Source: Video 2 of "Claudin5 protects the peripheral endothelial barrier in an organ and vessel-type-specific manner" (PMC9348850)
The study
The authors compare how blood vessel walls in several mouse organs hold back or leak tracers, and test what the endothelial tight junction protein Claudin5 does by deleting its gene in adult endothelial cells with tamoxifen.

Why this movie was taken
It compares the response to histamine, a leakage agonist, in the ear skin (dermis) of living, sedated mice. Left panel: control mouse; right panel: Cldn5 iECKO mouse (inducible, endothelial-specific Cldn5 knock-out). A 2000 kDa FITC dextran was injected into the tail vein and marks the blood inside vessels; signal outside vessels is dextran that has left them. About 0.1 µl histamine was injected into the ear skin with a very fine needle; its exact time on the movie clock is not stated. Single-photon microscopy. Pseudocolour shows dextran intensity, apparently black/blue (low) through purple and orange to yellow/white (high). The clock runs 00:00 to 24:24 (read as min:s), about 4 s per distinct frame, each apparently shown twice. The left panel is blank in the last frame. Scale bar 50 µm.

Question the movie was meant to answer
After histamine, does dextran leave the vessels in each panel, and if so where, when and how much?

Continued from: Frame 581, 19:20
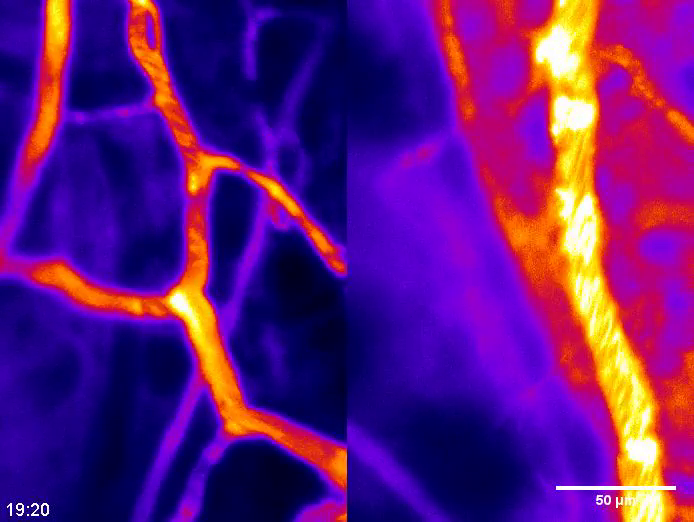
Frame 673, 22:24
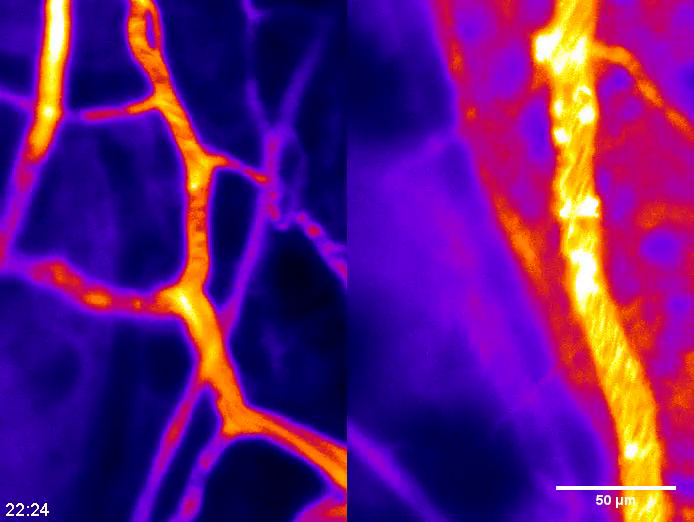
The control barrier stays largely sealed while blood is rerouted through its small vessels: the tissue around the trunk gains no haze, and the faint haze far below the left arm rises only slightly. The capillary linking the left vessel to the trunk carries plasma again by 19:52 and remains variable, which argues against a lasting plug. The trunk's side branch loses its full plasma column after 19:52 and is thin, with a beaded far segment, by 22:24, probably because red cells enter it unevenly or inflow falls. Plasma also brightens where it meets the hooked capillary, so the two may connect. I judged too early that the deposit below the upper branch point was dispersing; a bright spot still sits there.

The knock-out's broad pool persists. The late patch between its vessels fades until about 20:12, brightens abruptly to a new peak by 20:36, then shrinks to a thin strip along the oblique vessel by 22:00. This fits a second brief local leak that disperses, although focus could contribute. The large bright areas on the wide vessel resolve into spots and a crosswise line, through changing deposits, attached cells or depth, while streaks show continued flow.

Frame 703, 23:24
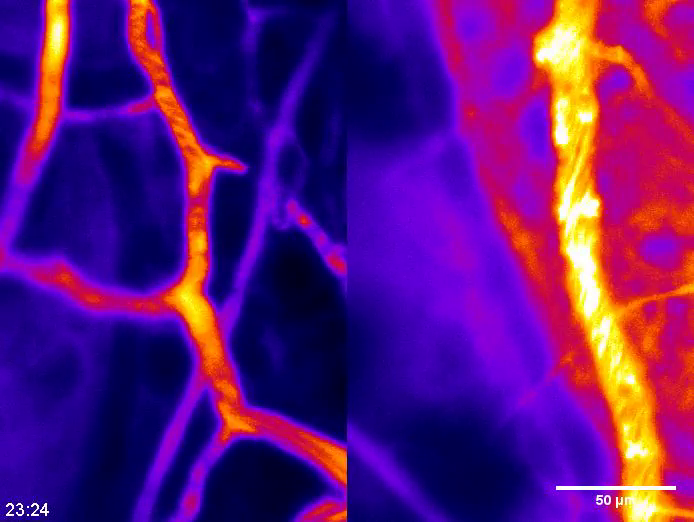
The control barrier stays sealed while a small vessel appears to be temporarily blocked. The trunk's side branch carries plasma across to the thin vessel beside it until 22:44. From 22:56 it ends in a blunt, plasma-filled stub that stays almost unchanged to 23:24. A lodged leukocyte or packed red cells would hold plasma like this, though the blocking cell is not visible and no vessel-wall constriction can be seen. The thin vessel brightens again at 23:04 despite the gap, so it probably has another inflow. The capillary linking the left vessel to the trunk keeps switching between plasma-rich and beaded, and no haze gathers around either.

The knock-out's pool persists without a clear new leak site. The thin capillary crossing the wide vessel shows on one side from 22:44 and on the other by 23:24, just as the upper right branch's far segment dims. This could be blood rerouting, but the surrounding tissue also turns brighter and grainier, so depth may contribute. Long streaks show continued flow.

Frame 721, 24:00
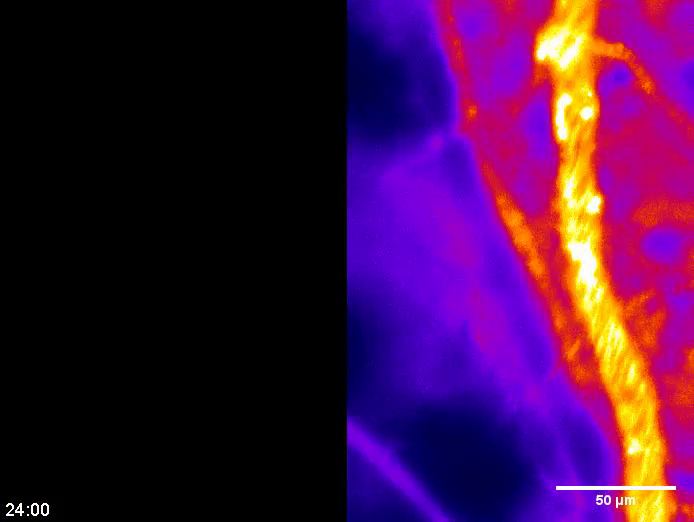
The knock-out's escaped dextran forms a pool much thicker than the wide vessel's plane suggested, as a series of depth shifts now reveals. At 23:28 the wide vessel softens while the oblique vessel sharpens. From 23:36 to 23:44, and again from 23:52 to 23:56, the wide vessel is lost beneath a broad, bright, grainy sheet of tracer, with different capillaries sharp at its edge. The original view returns at 23:48 and 24:00 with pool and flow streaks nearly unchanged, so this was neither fresh leakage nor clearance. Some of the sheet's glow is probably blur from the vessel. My plateau therefore describes mainly one depth. The rounded region below stays dark and well outlined throughout, which supports a real structure that excludes dextran, perhaps part of a hair follicle or fat cell.

The control opens no new leak site before its recording ends after 23:56: a bright plasma surge crosses the trunk's middle junction at 23:48 without leaving haze. Its side-branch stub persists, so the probable blockage had not cleared.

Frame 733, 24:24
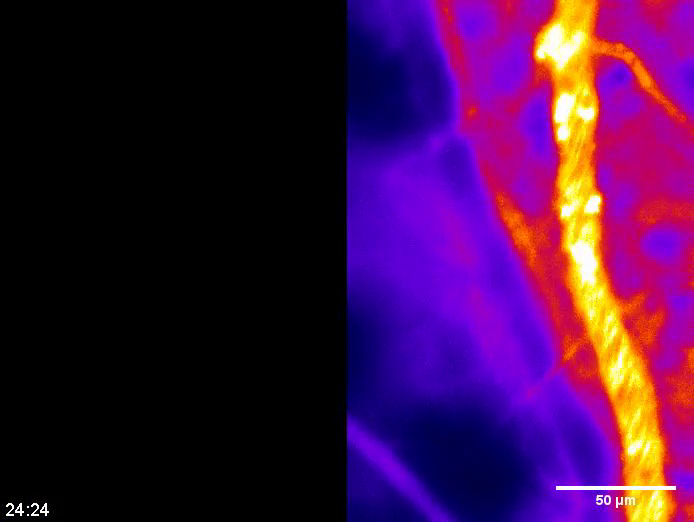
The knock-out's small vessels are still perfused as the recording ends, and its leaked dextran stays where it was. A thin capillary running from the dark region across the oblique vessel's lower end toward the wide vessel, probably the intermittently filled one noted earlier, is faint at 24:04, nearly lost at 24:12, then bright at 24:16 and again at 24:24. Plasma gaps between red cells probably cause this, since neighbouring tissue stays constant. The upper right branch likewise goes from beaded to an almost continuous plasma column. No halo grows around either vessel, and streaks show flow in the wide one.

The pool neither spreads nor clears, so removal of 2000 kDa dextran from the matrix is too slow to see here; whether any gaps remain open is unknown. Over the whole movie, control leaks were local and largely resealed, whereas the knock-out's were broader and left a lasting pool. That fits Claudin5 limiting histamine leakage, but one unmatched field per genotype cannot prove it.

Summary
Dermal endothelium confines large plasma tracers by sealing its cell contacts. Histamine is known to loosen these contacts, chiefly in venules (PMC4497677), and Claudin5 helps seal arterioles and the first capillaries (PMC6048163). At 00:00 both mice retained the 2000 kDa dextran, so Claudin5 loss alone caused no obvious leak. Separate leak sites appeared in both ears between about 02:36 and 03:24.

In the control, haze between the left vessel and trunk grew to about 05:40, then slowly paled. A second burst escaped beside the lower trunk from 09:24 to 10:16, and a weaker one formed under its left arm by 10:48. Both faded, consistent with resealing, and no new site opened afterwards, but faint haze kept spreading below the left arm.

In the knock-out, fixed patches along the oblique vessel appeared from about 02:52 and merged by 05:36. Tracer rose beyond the wide vessel from about 04:20, nearly levelled off around 11:48 and remained at 24:24, with late local bursts at 18:12 and 20:36. Blood kept flowing in both networks, and the knock-out's wide vessel stayed about 14–17 µm across. Focus shifts, and one uniform loss of recorded light at 04:00, complicated several brightness changes.

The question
Dextran left vessels in both panels, but far more in the knock-out. The 00:00 frame shows nearly empty tissue in both. By 05:40 the control has one pale, mostly confined haze, while the knock-out has a bright, patchy pool along the oblique vessel. At 16:16 the control retains only faint haze, whereas the knock-out pool borders both sides of the wide vessel, as it still does at 24:24.

The movie answers where, when and relatively how much clearly for these two fields, but explains the difference only partly. Intensity was not calibrated, histamine arrival and vessel types were unmatched, and there is one field per genotype. In the same study's movie of a Cldn5 reporter mouse, which is not the knock-out, reporter-negative vessels also leaked widely and kept bright deposits to the end, while tissue beside reporter-positive vessels stayed dark for most of the recording. So a broad, lasting leak does not by itself require Claudin5 loss. The movie is consistent with Claudin5 limiting leakage but cannot establish that alone.

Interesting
1. The knock-out's early leak follows a narrow, oblique vessel with beaded plasma at 00:00. Plasma slugs empty into it from a curved side branch at 09:16 and about 14:24, so it probably collects capillary blood. In normal mouse skin, capillary segments with little Claudin5 also leak, in response to VEGFA (PMC6048163), so this vessel might have leaked anyway. I am fairly sure of the slugs' direction but unsure of vessel type. Arteriolar and venular markers and matched vehicle injections would test this.

2. Dark round cells lie along the knock-out's wide vessel from about 02:48 to 06:00, probably leukocytes rolling as the leak develops, and bright deposits later persist on its wall while plasma streams past (16:16, 24:24). The deposits could be dextran beneath basement membrane or attached cells. Their persistence is fairly certain; their identity is not. Red-cell streaks also tilt gradually, from about 8 to 18 degrees off vertical, so flow may have changed. Labelled leukocytes, junctions and basement membrane, with faster imaging, would distinguish these.

3. The late pool ends abruptly along the oblique vessel and surrounds rounded, tracer-poor areas. A matrix boundary may confine it, and cells or skin appendages may exclude it. I am confident of the pattern, less so of the cause, because depth contributes. Collagen imaging, cell labels and a smaller tracer would test it.

